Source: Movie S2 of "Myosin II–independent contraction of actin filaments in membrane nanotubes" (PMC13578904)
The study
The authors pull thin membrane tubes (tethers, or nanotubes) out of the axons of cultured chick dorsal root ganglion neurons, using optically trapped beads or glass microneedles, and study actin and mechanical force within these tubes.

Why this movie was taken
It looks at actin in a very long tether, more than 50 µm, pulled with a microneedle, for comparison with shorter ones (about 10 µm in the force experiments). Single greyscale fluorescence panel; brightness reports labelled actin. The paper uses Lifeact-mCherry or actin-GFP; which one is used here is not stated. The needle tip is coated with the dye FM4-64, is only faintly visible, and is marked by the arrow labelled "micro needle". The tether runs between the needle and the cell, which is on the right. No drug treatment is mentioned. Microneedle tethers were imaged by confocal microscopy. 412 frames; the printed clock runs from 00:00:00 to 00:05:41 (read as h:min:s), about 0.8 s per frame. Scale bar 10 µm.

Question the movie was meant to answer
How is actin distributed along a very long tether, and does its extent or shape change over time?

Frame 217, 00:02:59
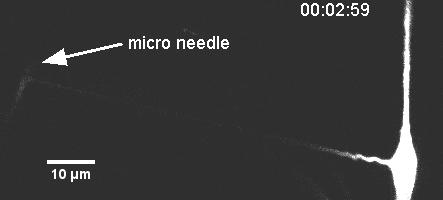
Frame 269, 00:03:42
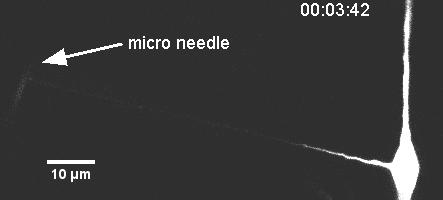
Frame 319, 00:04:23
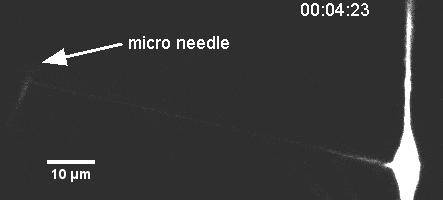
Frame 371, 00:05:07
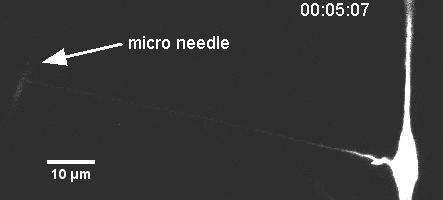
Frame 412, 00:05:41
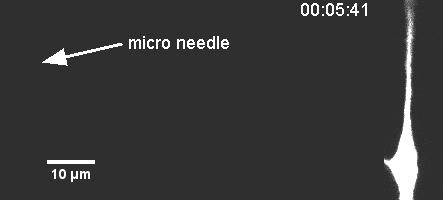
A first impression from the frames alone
The actin shaft looks discontinuous at its root, then the outer piece overlaps a stub: possible break and telescoping rather than a simple fold. Seen: at about 292 s (frame 353) a bright outer segment is offset sideways from a bright stub on the axon, with a dim gap between them. By about 302 s (frame 365) the outer segment reaches and overlaps the stub. At 307-311 s (frames 371-376) a short arm pointing toward the needle lies beside the incoming shaft, ending about 4 µm from the axon, close to where the stub ended. By about 318 s one straight shaft is back. The notes read this as a hairpin or coil. Inference: the shaft may instead have severed or slipped apart, with retrograde flow driving the outer piece past the stub's free end, which was pushed aside. A Z-fold partly out of focus, or a side protrusion, would look similar. A break followed by re-engagement would bear directly on how actin in a tether gains and loses force.

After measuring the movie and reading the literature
Apparent break in tether actin is probably folding
In one episode in one tether, the actin strand near the axon seems to snap and slide past its own stump, but the dim stretch stays bridged by signal and the later side arm appears in a different place, which fits a buckle or fold better than a break, without excluding a partial break.

What cannot be tested comes first: this is one episode in one tether, in one optical plane, with saturated pixels and no membrane marker or force trace. Continuity in depth is therefore inferred.

The first reader saw the actin shaft split near its root, a dim gap, and later a short arm beside the shaft, and proposed breakage followed by the outer piece sliding past its stub. The shapes are real. Breakage with sliding is not supported, though not fully excluded.

From frame 350 to 363 a dim stretch about 1 µm long separates a bright outer segment from a bright stub. It is bridged by signal in 14 of 14 frames: the dimmest point of the best path reads 110-191, against 51-52 in the nearly actin-free distal tether and a background of 47. Blur is unlikely to account for this, since the saturated axon edge falls off in about two pixels.

Movement gives mixed evidence. Over frames 350-363 both ends move inward at about 140-150 nm/s with no net closing, as expected for one feature travelling along a strand. But in frames 357-363 the stub end has stalled and the gap shows a weak closing trend of one to two standard errors, which sliding would also produce. At frame 363-364 the site fills in as the shaft also brightens, but the site gains more (ratio 0.69 to 0.92), so a focus change is not the whole answer.

The arm does not match the old stub. The stub end last sat 1.5-1.9 µm from the axon; the lobe appears 4.0 µm out at frame 364, reaches 4.6 µm at 371-372, and returns to 2-3 µm by 380-387. It grows from the shaft's underside and merges back, as a fold would.

Similar looks recur. At frames 62-66 a gap-like stretch becomes a continuous S by 68-69 as the shaft brightens. Of 11 dim-root episodes in this movie, 8 are followed by a bright continuous path within 20 frames. Movie S1 has kinks and side lobes, but neither of the two other movies shows the full sequence.

The source paper names helical buckling and cites this movie for it, without describing this episode in the parts read. The nearest other paper opened, PMC9068697, reports kinking and breaking of cofilin-rich filopodia at their base and an S-curve partly lost in depth. I give buckling or folding 70%, partial severing or thinning 15%, complete severing 8%.

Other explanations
1) Complete severing, then the outer piece slides past a stub: 0.08. For: look of frames 353 and 371-372; weak closing with a stalled stub at frames 357-363. Against: bridging signal in 14 of 14 frames; stub end retreats early (228-252 nm/s, frames 350-357); arm about 2 µm from the last stub end.
2) Partial severing or local thinning with some filaments bridging: 0.15. For: dim but non-empty site; site recovers more than the shaft at 363-364; cofilin-rich filopodial bundles kink and break near their base (PMC9068697). Against: recovery within one 0.8 s frame is fast for regrowth. Not separable from tilt in a single plane.
3) Separate filopodium: 0.04. For: Movie S1 has an independent protrusion on the axon. Against: the lobe grows from the shaft's underside, frames 364-370, and merges back by about 385.
4) Focus, compression or saturation artefact alone: 0.03. Focus flicker is real (e.g. frame 345), but the lobe persists across frames 364-379.

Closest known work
PMC13578904 (source, opened): helical buckling of retracting actin in this same movie; same kind of event, this episode not described in the parts read.
PMC9068697 (Hylton 2022, opened in passages): nearest for both leading readings. Growth-cone filopodia kink, break and collapse near a cofilin-rich base, and a tomogram has an S-curve whose middle is invisible because it passes through Z. Differs: native filopodia, not pulled tethers.
PMC8960877 (Leijnse 2022, opened in passages): actin in filopodia and pulled tethers bends, buckles and coils, explained by twist. Differs: other cells; no gap-then-hairpin sequence in passages read.
PMC3605414: not opened, listing only. PMC4291635: attempted, not in the open collection.
Left as new: only the detailed course of one apparent gap followed by a short hairpin at an axonal tether root.

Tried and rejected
First bottleneck measure used axon column x=415 and gave false gaps in early frames; redone with x=402. First end-speed fit was corrupted by dim frames and replaced by half-depth crossings. The claim that both ends move equally throughout was re-tested with six settings and four windows: it holds over frames 350-363 but not at 357-363, so it was narrowed. The claim that the one-frame reconnection is just focus was weakened by the ratio rise 0.69 to 0.92. Two arm-tracking scripts failed; the arm position comes from a row threshold that can switch between stub and lobe, and its jump at frame 363-364 is such a switch. There is no known true actin break near the root as positive control; the nearly empty distal tether was the no-actin level.

